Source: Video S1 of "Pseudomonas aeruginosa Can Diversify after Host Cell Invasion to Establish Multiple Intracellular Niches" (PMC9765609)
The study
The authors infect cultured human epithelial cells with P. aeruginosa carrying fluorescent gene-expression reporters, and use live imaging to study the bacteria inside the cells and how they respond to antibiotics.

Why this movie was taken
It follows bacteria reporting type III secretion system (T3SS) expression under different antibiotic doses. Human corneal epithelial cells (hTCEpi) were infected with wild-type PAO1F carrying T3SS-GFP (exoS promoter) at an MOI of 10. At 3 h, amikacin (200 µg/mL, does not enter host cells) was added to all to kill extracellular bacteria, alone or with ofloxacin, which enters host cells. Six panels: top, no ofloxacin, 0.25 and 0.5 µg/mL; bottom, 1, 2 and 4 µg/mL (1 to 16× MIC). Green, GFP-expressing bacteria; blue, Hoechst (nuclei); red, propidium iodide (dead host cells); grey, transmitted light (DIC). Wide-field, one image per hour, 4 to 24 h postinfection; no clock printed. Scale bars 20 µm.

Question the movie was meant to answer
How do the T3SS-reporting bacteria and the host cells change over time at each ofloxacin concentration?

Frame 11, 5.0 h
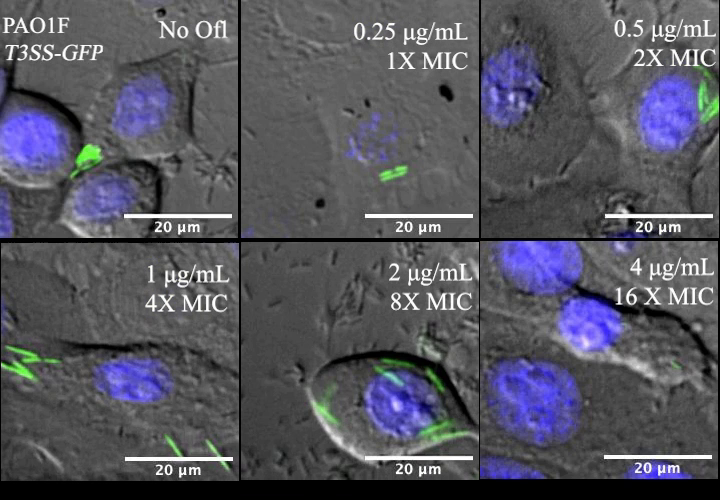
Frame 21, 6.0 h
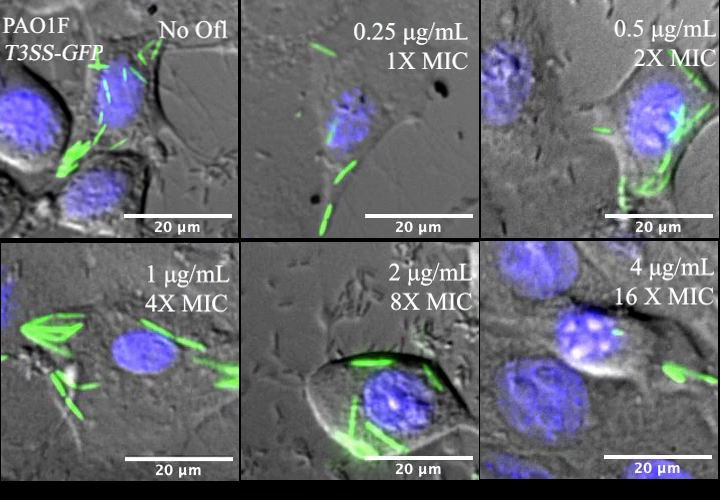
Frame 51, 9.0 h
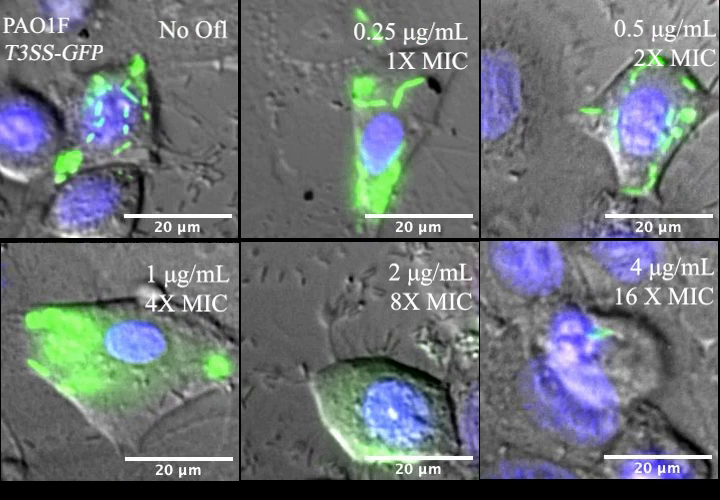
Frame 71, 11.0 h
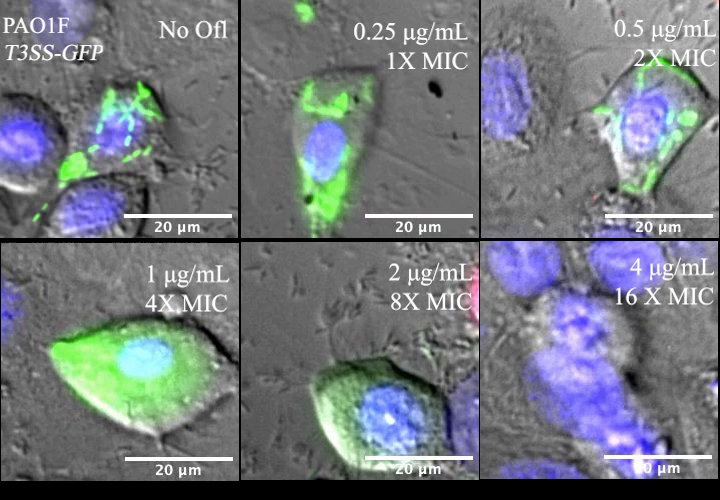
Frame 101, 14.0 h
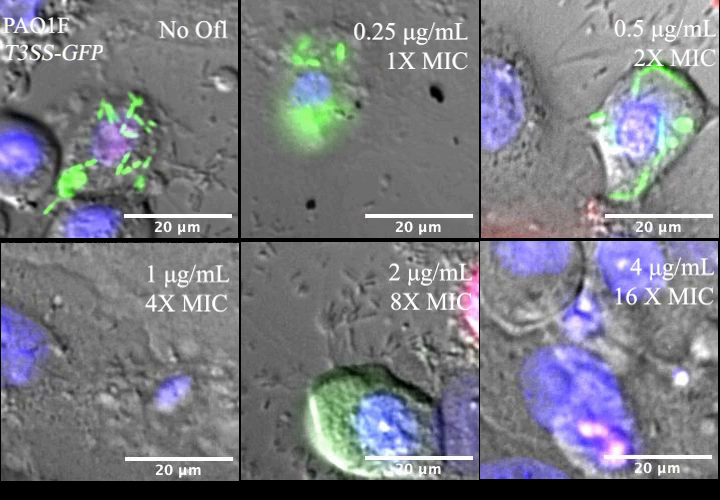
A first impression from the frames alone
GFP released from dying bacteria stays on one side of the host for hours before it overlaps the nucleus. Seen: at 7 h thickened rods and wedge-shaped bodies occupy the cell. At 8 h a diffuse T3SS-GFP haze fills mainly one side and stops near the nucleus, which has little overlapping signal. At 9 h the haze is still lopsided. Only at 10-12 h does it spread more evenly and clearly overlap the nucleus. Known: free GFP crosses a cell in seconds to minutes and passes nuclear pores, so a gradient lasting hours is not expected for free cytosolic GFP. Inference: the early haze may be confined, in a large vacuole, in swollen wall-deficient bacteria or in aggregates, and released to the cytosol later. That would make two steps, bacterial failure and then escape of the contents. Alternatives are ongoing local lysis, a thinner far side, or wide-field blur over intact bacteria.

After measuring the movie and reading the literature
Swollen round bodies hold GFP on one side
In the one host cell shown at this antibiotic dose, green bacterial protein stayed on one side for about two hours and then reached the nucleus, probably because bacteria swelled into bright round bodies and emptied one after another; how even the glow looks at the end is exaggerated by a saturated display.

No stain, bleaching or minute-scale image in this paper can tell what the green bodies are, so the mechanism below is inferred, from one cell and six hourly images; the file repeats each image ten times.

What is seen. At 1 µg/mL ofloxacin rods lie on both sides of the nucleus at 6 h. At 7 h some are joined by round bodies; at 8-9 h a bright mass fills the left and a separate round body 4-6 µm across sits at the far end. Green excess left, right and over the nucleus is 62, 0.5 and 4 at 8 h; 80, 23 and 25 at 9 h; 103, 46 and 59 at 10 h. The lopsided start and later nuclear overlap are real. The haze does not stop at the nucleus, though: the left half of the nucleus is brighter than its right, following the cytoplasm. And the late evenness is exaggerated: 57% of the footprint is near the ceiling at 12 h, while Fig 3A, apparently the same cell at lower gain, shows compact bodies, local haze and a nearly clear far side.

Comparison cells. At 2 µg/mL haze enters the nucleus by 7-8 h and stays flat to 19 h, yet left/right remains 2.4-3.9. Shape and overlay thus give a lasting gradient; 9 h at 1 µg/mL (3.5) is inside that range, 8 h is not. At 0.5 µg/mL a smooth round body stays in one place from 7 to 18 h. Round bodies are clear in 2 of 6 panels, the one-sided haze in 1 of 6. Thick clumps also occur without drug (4.5 µm), which counts against using thickness as proof.

Inference. Damaged bacteria probably swell, keep GFP and empty at different times, while the host rounds up. Filaments, spheroplasts and lysis are known fluoroquinolone responses of this species. In biofilm most round cells last under a minute, which counts against hours-long bodies, although the 0.5 µg/mL cell shows that one can persist. The smooth slope beyond the bodies is not explained by free mixing; blur and thickness are likely but unmeasured. A host compartment is not excluded. A single late escape step is not shown. At 13 h no GFP remains in the panel; lysis or detachment is unresolved.

The two other movies opened show foci without whole-cell haze. The source pictures the cells but was not found to discuss the haze. Nearest known work is PMC10896071, without a host. What is left as new is small: possible long-lived GFP-filled bodies inside host cells.

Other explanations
1. Geometry, blur and display alone, GFP already free at 8 h (0.15). For: the 2 µg/mL cell keeps a 2.4-3.9 fold left/right difference for 10 h, so 3.5 fold at 9 h is inside that range (n = 1 comparison cell). Against: 62 vs 0.5 at 8 h is far outside; compact bodies at 12 h in Fig 3A.
2. Vacuole or other host compartment that later opens (0.12). For: smooth, long-lived round bodies could also be filled compartments; vacuolar GFP stays in foci in 2 of 2 other movies. Against: rods lie free on both sides of the nucleus at 6 h, the T3SS-on cytosolic picture (Fig 1A); haze spreads beyond the lobes at 8 h. No marker.
3. GFP in aggregates or in stiffened cytoplasm (0.05). Untested.
4. Host rounding adds to the nuclear overlap. Contributor: nuclear area at a fixed Hoechst threshold falls 2141 to 1586 px, 7 to 11 h, but at 9 h it is 2020 with nuclear GFP already up.
5. Bleaching, drift or repeated frames: do not explain rising nuclear GFP; repeats add no data.

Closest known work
Nearest: PMC10896071 (passages opened): PAO1/PA14 under levofloxacin filament, form spheroplasts and lyse explosively; recA needed for spheroplasts. Same species, drug class and shapes; differs in agarose pads, no host. Left as new: the sequence inside a host cell and where the GFP goes.
PMC4834629 (passages opened): rods turn round and burst, freeing fluorescent protein and DNA; ciprofloxacin induces it; 86% of round cells last <60 s, some much longer. Biofilm, no host.
PMC9765609 (source, opened): the same cells pictured, haze not discussed in what I read.
PMC8853526 (passages opened): ofloxacin against intracellular P. aeruginosa reduces host death; no GFP distribution in passages read.
PMC3158749 (passages opened): free EYFP in mammalian cells; equilibrium intensity is inhomogeneous because of cell structure. No bacteria.
PMC13390426 (passages opened): dual T3SS reporter; nothing relevant found.
Nine searches listed no paper on GFP release from antibiotic-killed bacteria into a host cell; most hits were judged by title and opening only.

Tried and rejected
Nuclear exclusion: rejected, the nucleus lies on the cytoplasmic slope. Pure symmetric blur: rejected for the long inward tail, but blur may still add to the slope. Complete mixing by 10-12 h: rejected by saturation counts and Fig 3A. Raising the display floor to see structure at 12 h: failed, saturated. Thickness of GFP as a marker of swollen bacteria: rejected, because untreated and 1x MIC clumps are also thick. Left/right ratios from 10 h on: not used, left at ceiling. Bacterium versus host compartment: cannot be settled here.

